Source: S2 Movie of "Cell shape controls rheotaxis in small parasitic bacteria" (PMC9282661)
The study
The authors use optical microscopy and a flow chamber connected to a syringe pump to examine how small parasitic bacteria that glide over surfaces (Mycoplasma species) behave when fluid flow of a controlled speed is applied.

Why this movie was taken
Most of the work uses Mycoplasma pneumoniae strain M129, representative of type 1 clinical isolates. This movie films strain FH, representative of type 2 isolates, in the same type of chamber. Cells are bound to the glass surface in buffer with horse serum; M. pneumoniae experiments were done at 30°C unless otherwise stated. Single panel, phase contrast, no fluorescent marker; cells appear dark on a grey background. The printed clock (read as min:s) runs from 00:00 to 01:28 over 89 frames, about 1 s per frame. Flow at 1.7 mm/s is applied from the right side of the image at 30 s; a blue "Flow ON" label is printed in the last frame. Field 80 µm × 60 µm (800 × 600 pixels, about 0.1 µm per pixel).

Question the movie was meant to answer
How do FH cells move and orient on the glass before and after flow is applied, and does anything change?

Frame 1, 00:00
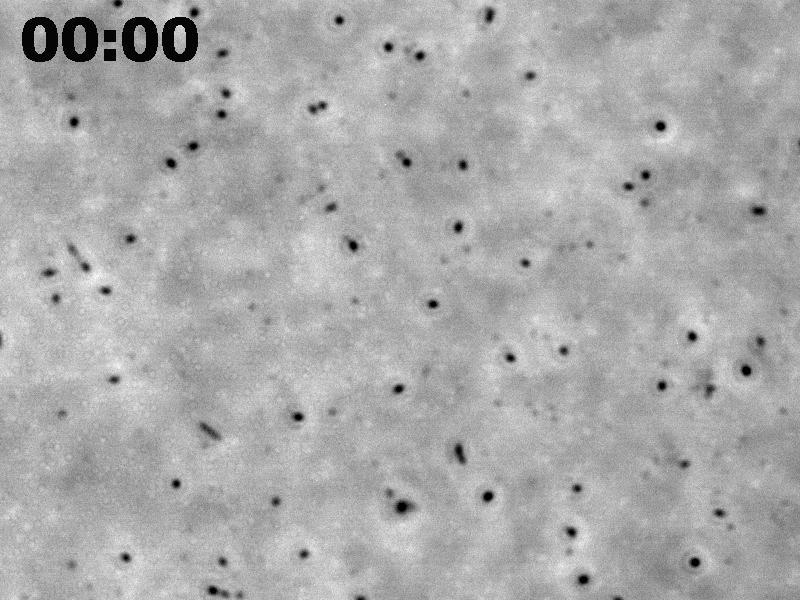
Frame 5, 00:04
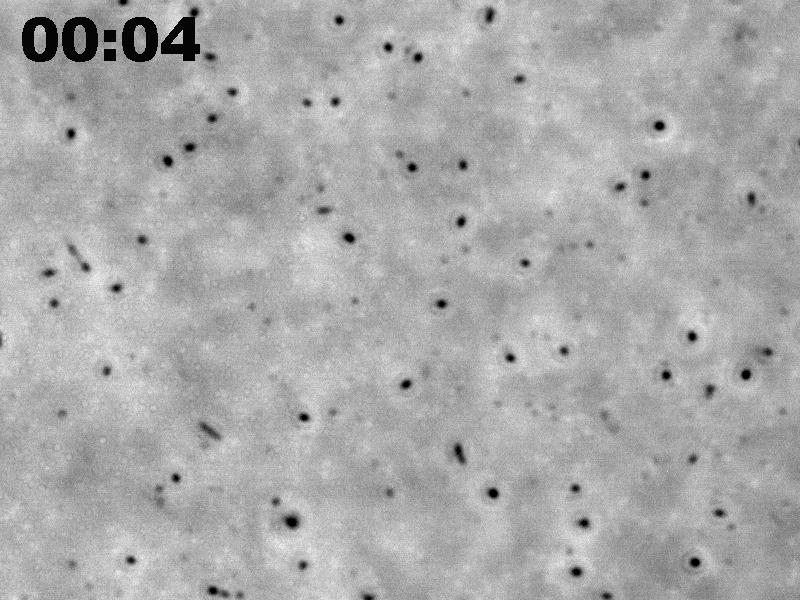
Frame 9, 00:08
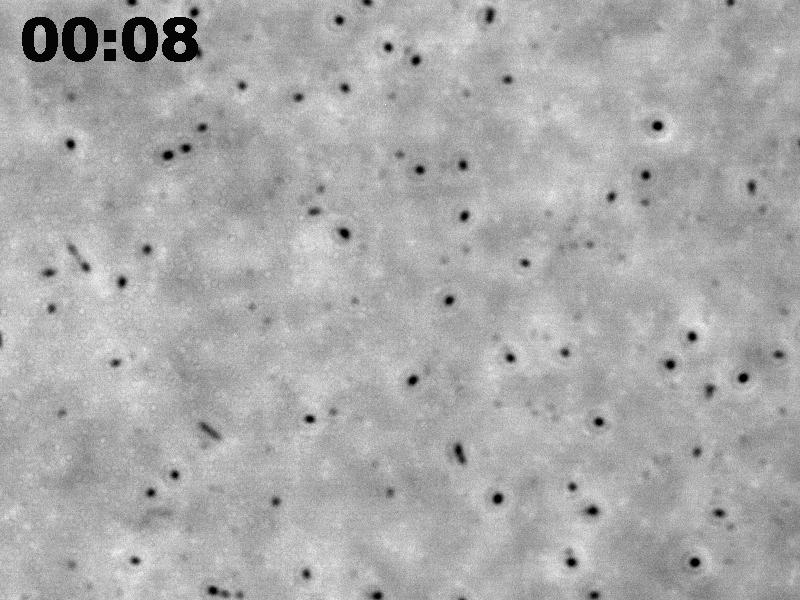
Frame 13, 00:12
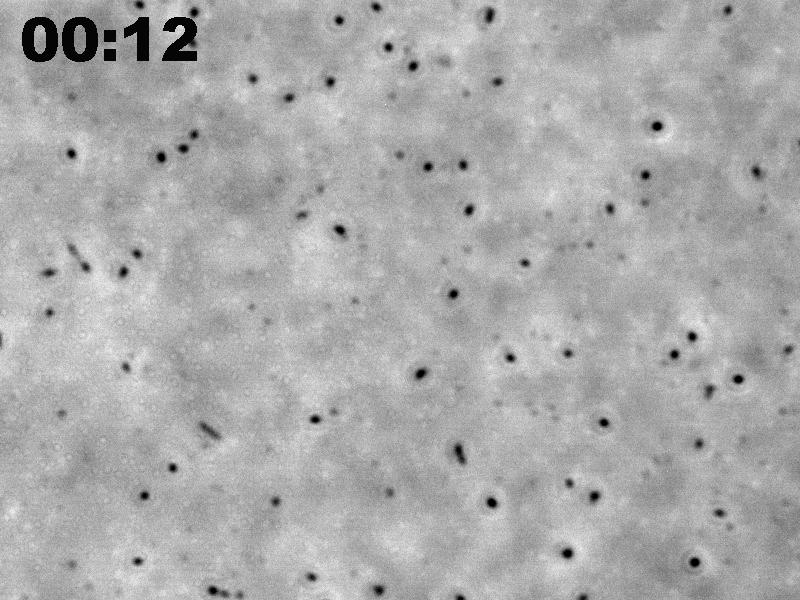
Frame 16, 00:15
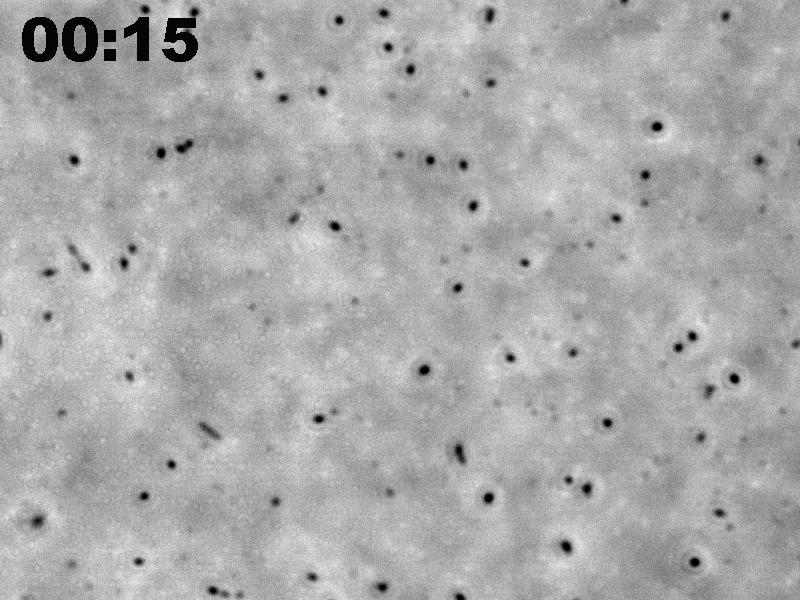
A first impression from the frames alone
Each cell's pre-flow turning sense may survive under flow as a sideways offset from the upstream axis. Seen, by eye from the close-ups: two cells turning clockwise before flow (the looper and the late arrival) climb upstream with a slow drift to their clockwise side. Three turning counterclockwise (the cell that left the upper-left group, the dark cell above the dumbbell, and a small faint cell at far left) end up drifting to their counterclockwise side. Two other gliders in the region run almost exactly along the flow, so they neither support nor contradict this. Inference: flow may not erase curvature but balance it. A constant internal turning rate against an aligning torque would give a steady heading offset whose sign equals the cell's handedness and whose size reports turning strength relative to drag. That would make the scatter in upstream headings partly deterministic rather than noise. The sample is small, chosen after the fact, and the offsets are about 1 µm over several µm of travel.

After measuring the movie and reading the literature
Gliding bacteria keep their turning bias under flow
Cells of a gliding parasitic bacterium that curve to one side in still fluid tend, in about seven cases out of ten, to move upstream at a slant to that same side once flow is turned on.

What could not be tested comes first. No opened movie varies flow speed within one strain or switches flow off again, and organelle and body are not separately visible. The cause is therefore untested, and the claim covers M. pneumoniae only, one movie per condition.

Mycoplasma pneumoniae glides with its attachment organelle in front, and in still buffer many cells curve. The source paper shows that flow straightens these paths upstream and calls the result unbiased. The first reader suspected, from five hand-picked cells, that each cell's turning sense survives as a sideways offset.

I tracked every glider. Among clear turners, late heading lies on the cell's own turning side in 13 of 16 cells here, 56 of 85 in S1 and 40 of 52 in S3: 109 of 153, with 44 against. In the FH movie the correlation is 0.38, p 0.045, rising to 0.47 with late arrivals. Alone that would be only suggestive: two strong loopers show no offset, weak turners show nothing, and a shared tilt flatters the raw sign match. S1 (0.36, n=105) and S3 (0.43, n=60) carry it; no shuffle in 10,000 reached the mean. Fixed cells do not drift, and the sham correlation before flow is null. M. mobile and M. penetrans were not significant, with few cells.

The reader's mechanism, an internal turning rate balanced by an aligning torque, predicts that body and path tilt together. In pooled isolated cells the two groups' paths differ by 24 deg and their bodies by 5 deg, as if the body trails like the paper's weathervane while the cell travels obliquely to it. I hold this loosely: the pool mixes movies with different mixes of handedness, the crab effect alone is significant only in S3, body axis also follows turning in S3, and before flow the crab angle does not follow turning consistently.

A leftover of the onset turn is the main rival. The association fades after 70 s in the FH movie, and there early heading accounts for it statistically; in S1 and S3 turning still predicts late heading beyond early heading.

The effect is modest, 11-17% of rank variance. The source paper neither states nor plots the link. The nearest work opened, on sperm, shows chirality-driven diagonal upstream drift as a population mean. What is left as new is the per-cell link in a gliding bacterium. The next test is repeated flow steps on labelled cells.

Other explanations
1. Leftover of the turn made at flow onset (frozen or slowly decaying), about 25%. For: in the main movie k adds nothing significant once heading at 35-45 s is held constant (0.24, p 0.23); medians decay in places (S1 CCW -21 to -3 deg, S3 CW 17 to 3). Against: the same partial is 0.29, p 0.011 in S1 and 0.43, p 0.011 in S3; side of onset heading does not explain it.
2. Torque balance with whole-body tilt (the reader's), about 25% as the main mechanism. For: S3 body axis correlates with k (0.39, p 0.004), S1 weakly (0.21, p 0.08). Against: main has the opposite sign (-0.41, p 0.07), and the pooled body difference is about a fifth of the heading difference.
3. Drift or tilted flow, about 3%. Fixed cells do not move; position-partialled correlations 0.53, 0.34, 0.37; opposite-handed neighbours within 120 px differ by a median 17-25 deg in the expected direction (8 of 8 pairs, 68% of 85, 75% of 52; pairs not independent).
4. Chance or picked cells, about 2%: all cells used, replicated, 0 of 10,000 shuffles.
5. Identity swaps: expected to dilute. Isolated cells give 0.49 (main) and 0.56 (S3), but S1 has only 7 such cells (0.29, p 0.53), so its dense field is not cleared.
6. Body-axis measurement blind to tilt: before flow the axis follows heading within about 8-17 deg; FH cells are nearly round (elongation 1.2), so the body test is weak in the main movie.

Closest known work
NEAREST OPENED: PMC4031982, mammalian sperm swim diagonally upstream because flagellar chirality opposes the shear torque. Same: intrinsic chirality gives sideways drift in upstream movement. Different: swimmers, population mean, individual path curvature neglected in the model. LEFT AS NEW: a per-cell link between handedness before flow and heading under flow in a surface-gliding bacterium.
PMC9282661 (opened, source): same movies; treats residual angles as unbiased spread.
PMC4923136 (opened): M. pneumoniae review; organelle plates bend about 30 deg; its reference list has M. genitalium MG_217 altering gliding through terminal organelle curvature (title only). No flow.
PMC12393216 (passages opened): Thermus upstream crawling; no handedness memory in those passages.
Abstracts only: PMC6668461, PMC7351478 (E. coli), PMC12956854 (chiral gliding cyanobacteria).
From memory, unverified: a PNAS 2015 paper on bimodal human sperm rheotaxis and individual beat asymmetry; searched, not found. If as recalled it is a per-cell precedent in sperm.

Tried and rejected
Needed tests that could not be run: flow-speed dose on one strain (speed is confounded with strain and viscosity); flow off and on again in the same cell (no opened movie has it); separate imaging of organelle and body; a movie-stratified crab test (tool budget spent). S4 tracking failed; S6 and S8 too few. Late-flow regression for a restoring torque was near zero in main and S1, small in S3, so it cannot tell a balanced offset from a frozen heading. Turning rate late vs before flow: no correlation (-0.25, 0.04, -0.14). A check body test did not exclude neighbours and found no k-body correlation in any movie; a check with isolated cells finds one in S3 (0.39). A check crashed. A pre-flow control window in S3 gave a borderline opposite-sign value (-0.17, p 0.051).

